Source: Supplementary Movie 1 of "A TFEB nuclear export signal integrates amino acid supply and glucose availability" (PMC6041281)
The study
The authors use cultured human cancer cell lines, mainly MCF7 (breast) and HT29 (colon), to study how nutrient supply and phosphorylation control where TFEB, a regulator of lysosome and autophagy genes, is located in the cell.

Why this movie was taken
Most studies look at TFEB at one fixed time, so the authors built a live reporter. These are MCF7 cells stably carrying a doxycycline-inducible TFEB-GFP, filmed without doxycycline, so only the low basal level of the fusion is present. No drug or starvation is described for this movie; the cells are in nutrient-rich medium. Single panel, one greyscale channel: brightness is TFEB-GFP. There is no nuclear marker visible, no printed clock and no scale bar. Live imaging was done on an inverted Nikon fluorescence microscope at 37 °C, with autofocus at each exposure. The file has 50 frames and the series is stated to cover 20 min; the exact frame interval is not given. The paper's still images come from cells in the bottom left corner.

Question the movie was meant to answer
How is TFEB-GFP distributed within individual cells, and does that distribution stay the same or change over the filming period?

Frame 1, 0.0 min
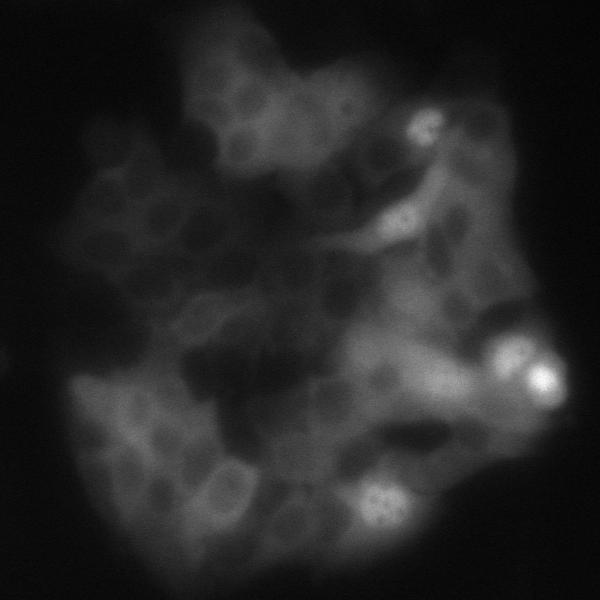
This colony of MCF7 epithelial cells carries TFEB-GFP, a readout of how each cell senses its nutrients. In fed cells, other work shows that mTORC1 at the lysosome surface phosphorylates TFEB, and 14-3-3 binding then holds it in the cytoplasm (PMC6294013). When phosphorylation falls, TFEB enters the nucleus and switches on lysosome and autophagy genes, and the exportin CRM1 carries it back out (PMC6098152). Its location is therefore a balance of import and export that can shift within minutes, and the movie asks whether single cells hold that balance steady without any imposed stress.

Most cells now keep TFEB mainly in the cytoplasm, as expected in rich medium: dark oval nuclei sit inside brighter cytoplasm, clearly in the lower-left group. A minority differ. The elongated cell, a compact cell near the upper-right margin and one near the lower edge concentrate TFEB in what appears to be the nucleus, where small dark patches are probably nucleoli excluding it. The very bright pair at the colony's right margin may be similar, but rounded, thick cells would also look bright in widefield. Total signal varies widely between neighbours, probably through uneven leaky expression, so the nucleus-to-cytoplasm contrast within each cell is the safer measure. One frame cannot show whether these states are stable.

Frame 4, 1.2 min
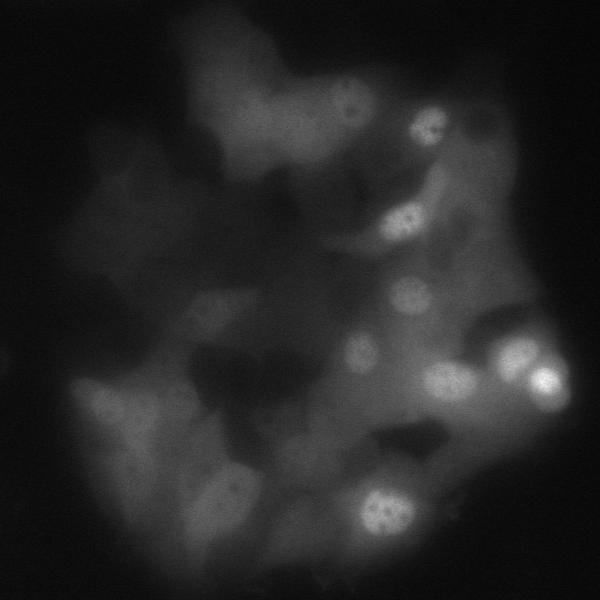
TFEB appears to be entering nuclei across much of the colony, with no imposed starvation. The clearest case is the bright cell of the lower-left group: its dark nucleus fills step by step to match the cytoplasm, and small dark spots, probably nucleoli, now stand out inside it. Dark nuclei also fade in its neighbours and the upper lobe. The elongated cell's processes dim by about a third while its nucleus holds, consistent with TFEB leaving the cytoplasm.

Import now probably outpaces export, perhaps because TFEB is losing phosphorylation and 14-3-3 binding. Near-synchrony hints at a shared cue such as handling or illumination, but that is a guess. The response is uneven: the nucleus at the upper-right margin stays dark.

Three nuclei also emerge in the right-hand sheet. The two smaller ones began close to their cytoplasm and now exceed it by roughly a third, mainly because the cytoplasm around them loses signal. The largest was probably already enriched. Sharper focus helps outline all three, but it could not by itself turn dark nuclei elsewhere bright.

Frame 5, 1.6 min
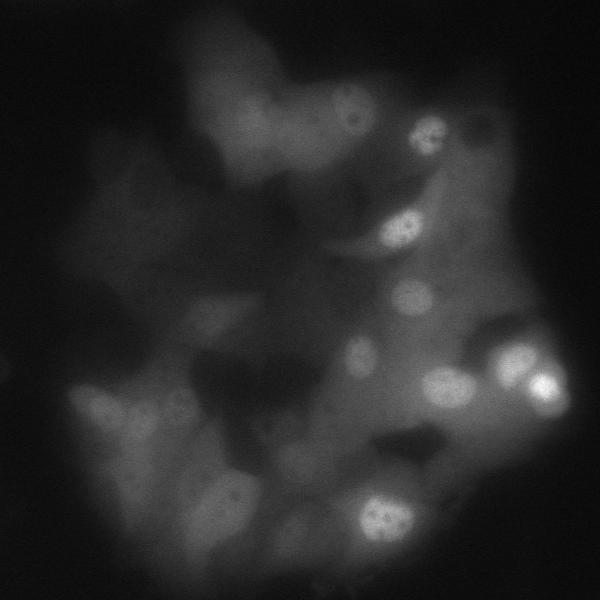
TFEB is still accumulating in nuclei, and several lower-left cells now pass from evenly spread to nuclear-enriched. Three nuclei at the top of that group stand out above their own cytoplasm, where a moment ago they were barely distinguishable. Faint nuclei also emerge in dim cells along the lower edge and in the upper lobe. The elongated cell goes further the same way: its process toward the upper right dims while its nucleus stays bright. Loss on one side of the envelope as the other holds or gains favours redistribution of existing protein; new synthesis would be too slow for this.

Import therefore probably still exceeds export, consistent with falling TFEB phosphorylation, though the movie does not report phosphorylation itself. Cells are at different stages: the large lower-left cell remains near parity, and the upper-right margin nucleus is still dark. In the right-hand sheet the innermost of the newly visible nuclei still gains contrast, whereas the large nucleus and the bright pair barely change. That staggering suggests each cell sets its own balance, even if the trigger is shared. Slight refocusing may sharpen some of the faintest nuclei.

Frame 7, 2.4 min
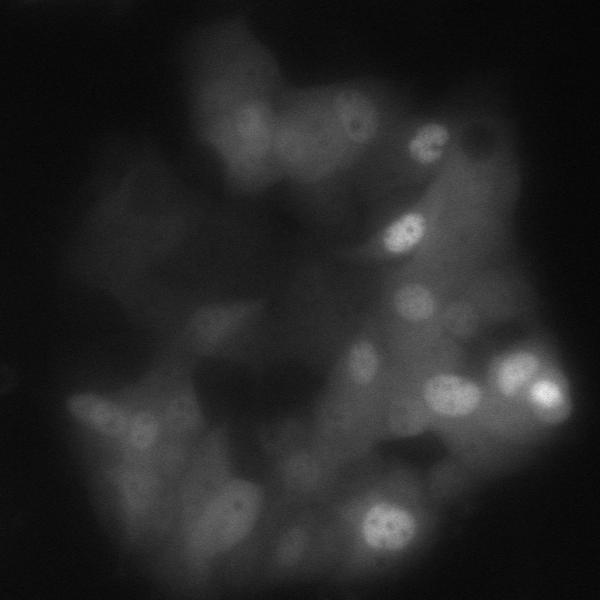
TFEB import now reaches cells that looked uniform a moment ago. In the right-hand sheet, three faint nuclei emerge step by step: one inward of the bright pair, one beside the large bright nucleus, and one below the pair toward the colony edge. They were indistinguishable from their cytoplasm before, so these cells have probably just crossed parity. A nucleus in the upper lobe and the dim one at the lower edge also separate further from their surroundings.

The elongated cell is furthest along: its remaining process has almost vanished while its nucleus stays bright. Uniform bleaching would dim both, so net transfer into the nucleus fits better, although the process may also be leaving focus. Its cytoplasmic pool may be nearly spent, which would soon slow further import.

The large lower-left cell lags, only slightly enriched around its nucleolus, and the upper-right margin nucleus still excludes TFEB. Persistent laggards argue that cells differ in sensitivity or timing, not just in expression.

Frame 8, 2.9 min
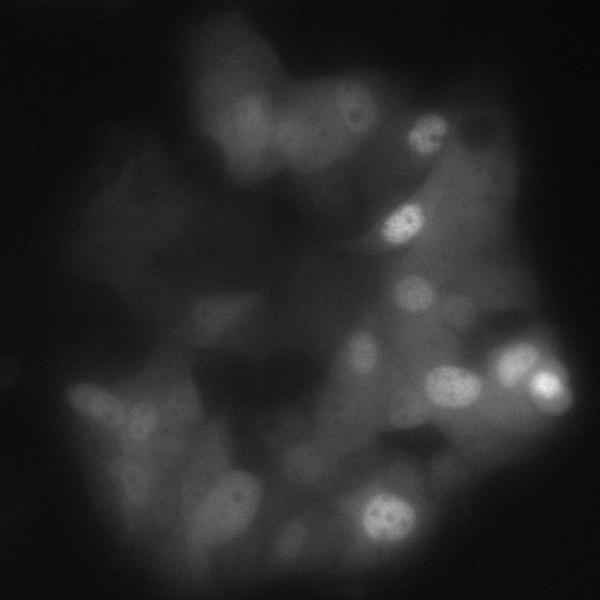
TFEB redistribution has visibly slowed: over this half-minute, no further cell clearly moves from cytoplasmic to nuclear. The strongly nuclear cells keep their TFEB, with the elongated cell's nucleus still bright beside an almost empty process, while the large lower-left cell stays near parity and the upper-right margin nucleus still excludes it. The whole colony shifts together, so this is not cell migration.

A pause in net transfer would mean that export is now close to matching import, not that shuttling has stopped. In the elongated cell, a depleted cytoplasmic pool could contribute, but the near-parity cells still have plenty of TFEB outside the nucleus, so their phosphorylation and export are more likely to set the limit. Half a minute is too short to call this a steady state.

The faint nuclei in the right-hand sheet hold the contrast they have just gained. A few others, in the lower-left group and the inward part of the sheet, lose a few per cent of theirs. That could be the first sign of renewed export, but so small a change could also come from focus.

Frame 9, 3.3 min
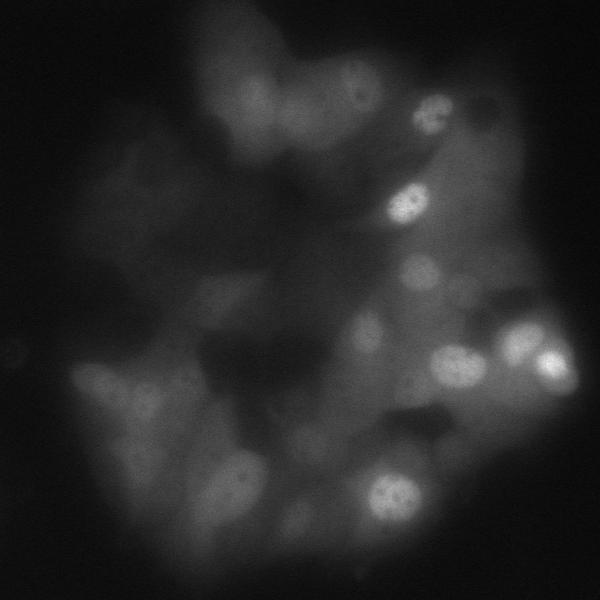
TFEB's balance is beginning to tip differently in different cells, although none visibly changes class over these roughly 25 seconds. The small nuclei at the top of the lower-left group, one in the inward part of the right-hand sheet and the strongly nuclear lower-edge cell are all slightly less distinct from their cytoplasm than a minute ago. Meanwhile the elongated cell still gains nuclear contrast and the large right-hand nucleus holds. The large lower-left cell remains near parity around its dark nucleolus, and the upper-right margin nucleus still excludes the protein. The colony moves as a unit, so its displacement says nothing about cell motility.

A colony-wide loss of focus should blur the elongated and large right-hand nuclei too, yet their internal detail and contrast are preserved. Early net export in the weaker cells is therefore the more likely reading, though local tilt could contribute over so short a time.

Cells sharing the same medium hold these different distributions side by side. That fits each cell having its own import–export balance, probably set by differences in TFEB phosphorylation. TFEB molecules may still be shuttling even where the total is constant, because total fluorescence cannot reveal equal exchange.

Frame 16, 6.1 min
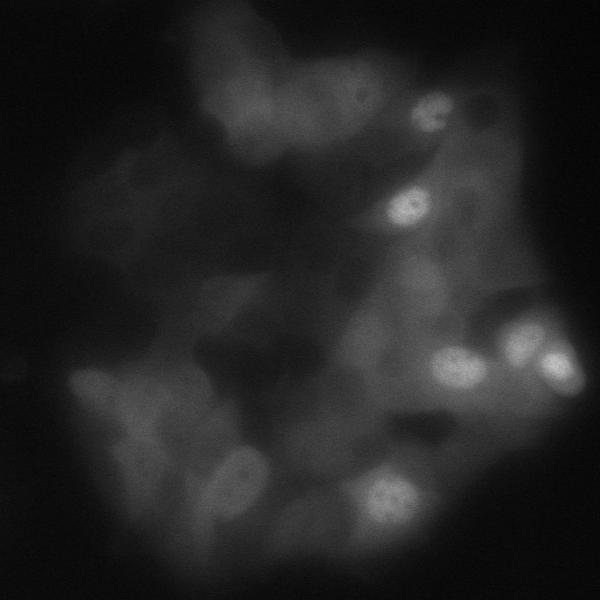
TFEB's balance has reversed: over nearly three minutes it drains from the nuclei of many weakly enriched cells, without any added stimulus. In the right-hand sheet, the nucleus inward of the large bright one fades first. The nucleus below the elongated cell follows more gradually, until both approach their cytoplasm. The dim lower-edge nucleus, the small lower-left nuclei and those in the upper lobe also lose contrast. Beside the elongated cell, a nucleus emerges darker than its cytoplasm, which blur alone would not readily create.

Export now probably exceeds import in these cells, perhaps because TFEB is being rephosphorylated, favouring CRM1 export and cytoplasmic retention by 14-3-3. The large lower-left cell follows too: its nucleus loses about a fifth of its signal and is now level with its cytoplasm.

The strongly nuclear cells diverge. The large right-hand nucleus keeps nearly all its TFEB. The elongated cell's nucleus turns later than the weaker ones, dimming from about 4.5 min as its process faintly returns, and the lower-edge cell's nucleus has lost some 15% while its cytoplasm recovers slightly. Starting from a higher nuclear load does not therefore fix when export begins.

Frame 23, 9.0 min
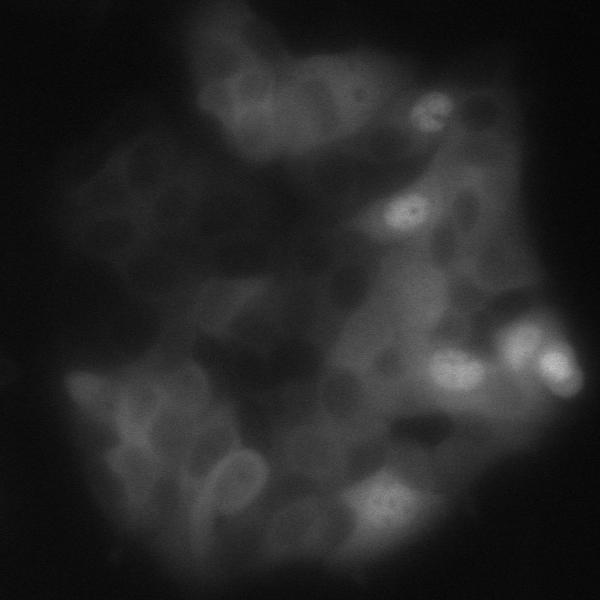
TFEB export now dominates across the colony, carrying many cells past parity to a cytoplasmic state. Nuclei beside the elongated cell darken first and progressively. Similar dark ovals then emerge in the upper lobe, the dim left-hand cells and the lower-left group, where cytoplasm now outlines them.

The strongly nuclear cells are also giving up TFEB: the elongated cell's nucleus dims steadily as its cytoplasm and process reappear, and the lower-edge cell's nucleus nears its surroundings. The large right-hand nucleus, which had held out, now starts to lose contrast. Bleaching would not refill the cytoplasm, and the colony's total signal is almost unchanged. A focus change may sharpen some dark nuclei, but gradual opposite changes within one cell favour transfer. The bright right-hand pair barely changes.

The large lower-left cell passes through parity to the cytoplasmic side: its nucleus now falls about a tenth below its cytoplasmic rim. Such a broad return suggests that a shared cue is fading or mTORC1 activity is recovering, with rephosphorylation promoting export; this remains a guess.

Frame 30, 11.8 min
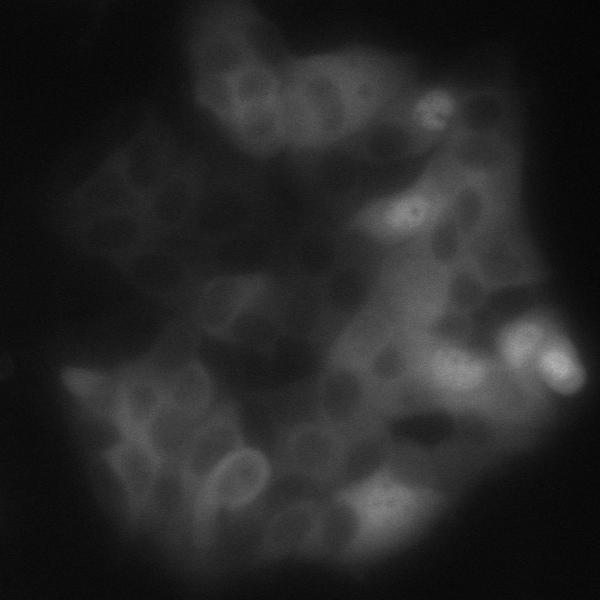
TFEB export has now reached the most strongly nuclear cells. The large nucleus inward of the bright pair loses TFEB steadily while its surroundings hold or brighten, leaving only a diffuse hump. The elongated cell's nucleus dims as its process refills, and the lower-edge cell's nucleus is almost level with its cytoplasm. Even the outer cell of the pair shows less contrast between nucleus and cytoplasm, although both cells remain nuclear-enriched and out-of-focus light from their rounded bodies blurs this reading.

Weaker cells have moved further into the cytoplasmic state: nuclei in the upper lobe, lower-left group and right-hand sheet stand out darker, partly through sharper focus. The large lower-left cell retains a bright rim around a dimmer nucleus.

The strongly nuclear cells began with more nuclear TFEB, so even at similar export rates they would cross parity later; slower rephosphorylation could also delay them. Their gradual emptying suggests sustained CRM1 export and cytoplasmic retention, though neither is measured here.

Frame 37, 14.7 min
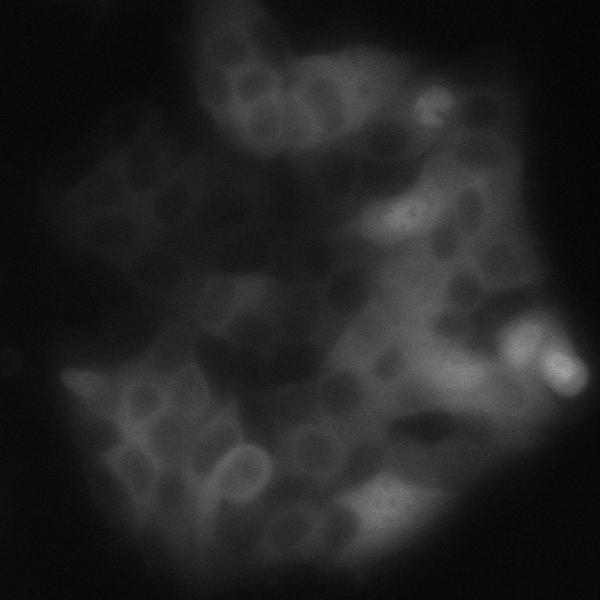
TFEB export continues, but the change is now concentrated in the cells that held the most nuclear protein. The large nucleus inward of the bright pair keeps draining until it is barely distinct from its surroundings. The elongated cell's nucleus loses nearly a tenth of its signal while its cytoplasm holds or gains slightly, leaving a nucleus only about a third brighter than its cytoplasm around dark nucleoli. Bleaching should dim both compartments by a similar fraction, and the colony's total fluorescence hardly falls over this interval, so net export explains the loss.

Most weaker cells have already crossed to the cytoplasmic state and now change little. Some nuclei in the lower-left group and one near the right margin still grow darker against their cytoplasm. This slowing suggests that import and export are approaching a new balance, probably with more TFEB phosphorylated and retained by 14-3-3.

The lower-edge cell stays near parity, and the bright pair remains nuclear-enriched despite slight dimming. The return is therefore colony-wide but not uniform, which fits cell-specific set points or slower rephosphorylation in these cells.

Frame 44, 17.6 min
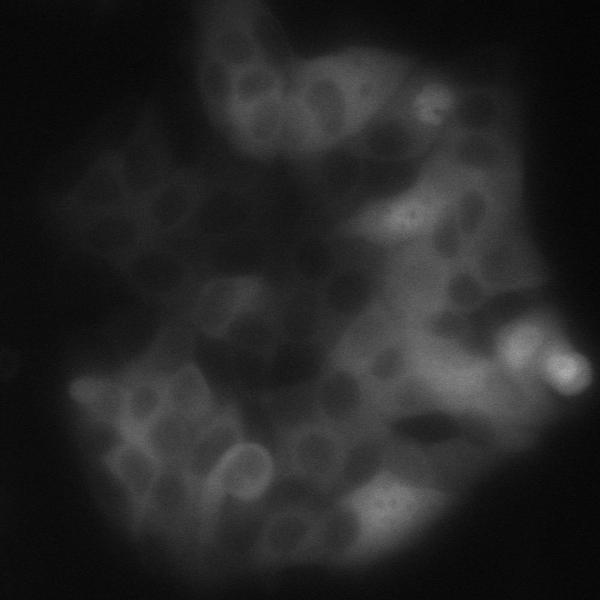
TFEB is settling into a mostly cytoplasmic distribution, and net export has almost stopped in most cells. What remains is clearest in the large nucleus inward of the bright pair, now hard to tell from its surroundings, and in the pair's inner cell; each loses a further 6–7%. The elongated cell, by contrast, has nearly levelled off: its nucleus dims by only a few per cent and stays about a third brighter than its cytoplasm. The compact cell beside the dark upper-right margin nucleus changes as little. Total fluorescence is steady, so bleaching does not account for the larger losses.

Most other cells hold their dark nuclei, and the large lower-left nucleus stays the same amount below its rim, so import and export are probably close to balance, with enough TFEB phosphorylated to keep it cytoplasmic. The elongated cell seems to be reaching that balance at a higher nuclear share than its neighbours.

Two cells change shape. At the lower-left group's outer tip, one cell draws in and rounds its pointed edge, and the outer cell of the bright pair becomes rounder. Neither has a clear link to TFEB, but the rounding makes the pair's brightness a poor guide to its nuclear content.

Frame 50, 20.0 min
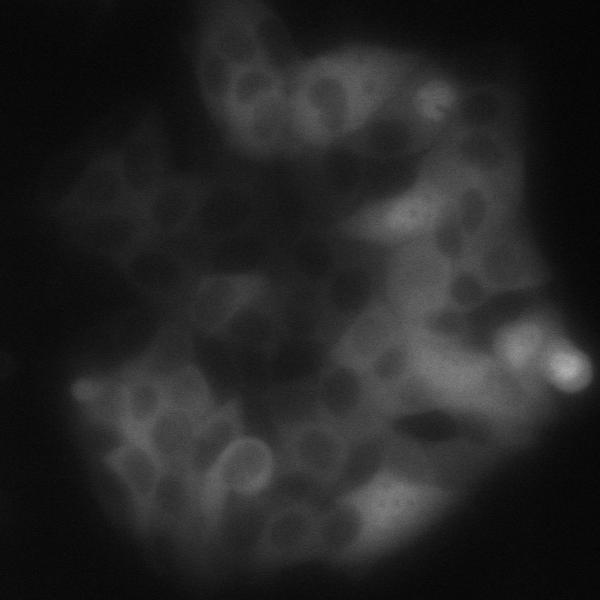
TFEB ends the movie mostly cytoplasmic and near a new balance: most nuclei in the upper lobe, lower-left group and right-hand sheet stay darker than their cytoplasm, about as dark as at the start. What remains is slow. The elongated cell's nucleus and the inner cell of the bright pair lose only a few per cent, and the compact cell near the upper-right margin is steady. The outer cell of the pair brightens slightly at its centre as it rounds up further, which probably reflects thickness rather than import.

The large lower-left cell's nucleus stays just below its rim without filling. Below the elongated cell, a faint oval nucleus becomes discernible near parity, but its contrast does not change measurably, so sharper focus is a better explanation than renewed import.

Over 20 minutes, then, many cells took TFEB into the nucleus and sent it back out without an imposed stimulus, at different times and to different extents. The elongated cell ends with less nuclear TFEB than it began with, so its opening state was probably not its resting one. Shifting TFEB phosphorylation, which sets import against export, is the probable cause. The movie shows one such excursion, so it cannot establish a regular rhythm or exclude a response to imaging.

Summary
TFEB's location in each cell reflects a balance of nuclear import and export. Other work shows that mTORC1 phosphorylation, 14-3-3 binding and CRM1 export keep it cytoplasmic in fed cells, and that dephosphorylation lets it enter the nucleus (PMC6098152). At 0.0 min most of these MCF7 cells held TFEB in the cytoplasm, while a minority were nuclear-enriched. By about 2.4 min many had taken TFEB into the nucleus, where small dark patches, probably nucleoli, excluded it, and the elongated cell's processes dimmed. That was the peak for most weakly enriched cells, which began to lose nuclear contrast by 2.9–3.3 min and were clearly emptying by 6.1 min. The elongated cell peaked a little later, at about 3.3–3.7 min, and the large right-hand nucleus held until after 6 min. Export then spread, so that by 11.8 min dark nuclei were common again and the elongated cell's cytoplasm had refilled. By about 17.6 min change had almost stopped, and at 20.0 min most cells were cytoplasmic, with the rounded bright pair the main exception. Shifting phosphorylation probably drove this round trip, but the reporter shows only location.

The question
TFEB-GFP is distributed differently from cell to cell, and in many cells that distribution changes within minutes. The movie answers this clearly for the larger changes. The large lower-left cell has a dark nucleus at 0.0 min, a filled one at 2.4 min, one level with its cytoplasm at 6.1 min, and one dimmer than its rim at 11.8 min. The elongated cell's nucleus is about 1.8 times as bright as its process at the start, about 4 times at 3.3 min and 1.3 times at the end. The upper-right margin nucleus stays dark throughout. Bleaching cannot explain the return, because the colony's total signal falls only about 2% after the first four minutes. The answer is partial for faint or rounded cells, where focus and thickness interfere. One excursion cannot establish repeated or regular oscillation, or show that it arose spontaneously.

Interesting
First, many cells import TFEB near-synchronously soon after filming starts. In MCF10A cells, other work found asynchronous TFEB-reporter fluctuations of about two hours when amino acids were lacking, and smaller ones when they were abundant (PMC10547473), so this fast shared excursion looks different. A shared cue, such as handling, temperature or illumination, could briefly lower TFEB phosphorylation. I am fairly confident of the timing but not of the cause. Longer pre-equilibration, varied light doses and fixed, unilluminated controls would test it.

Second, most of the import takes about two minutes, whereas strongly nuclear cells are still emptying after ten. In HeLa cells, nuclear TFEB leaves as two pools with time constants of about 70 and 216 s (PMC6098152), so the slower loss here suggests continuing re-import or slow rephosphorylation rather than export capacity alone. Confidence is moderate, because focus changes distort the rates. Photobleaching recovery in single nuclei, with and without CRM1 inhibition and with a nuclear marker, would separate these possibilities.

Third, neighbours in the same medium respond differently: the upper-right margin nucleus never fills, while the bright pair stays enriched. This could reflect differences in mTORC1 activity, expression level or cell-cycle stage. The first case is clear; the rounded pair is less certain. Co-imaging TFEB with mTORC1-activity and cell-cycle reporters, normalised to expression, would test this.

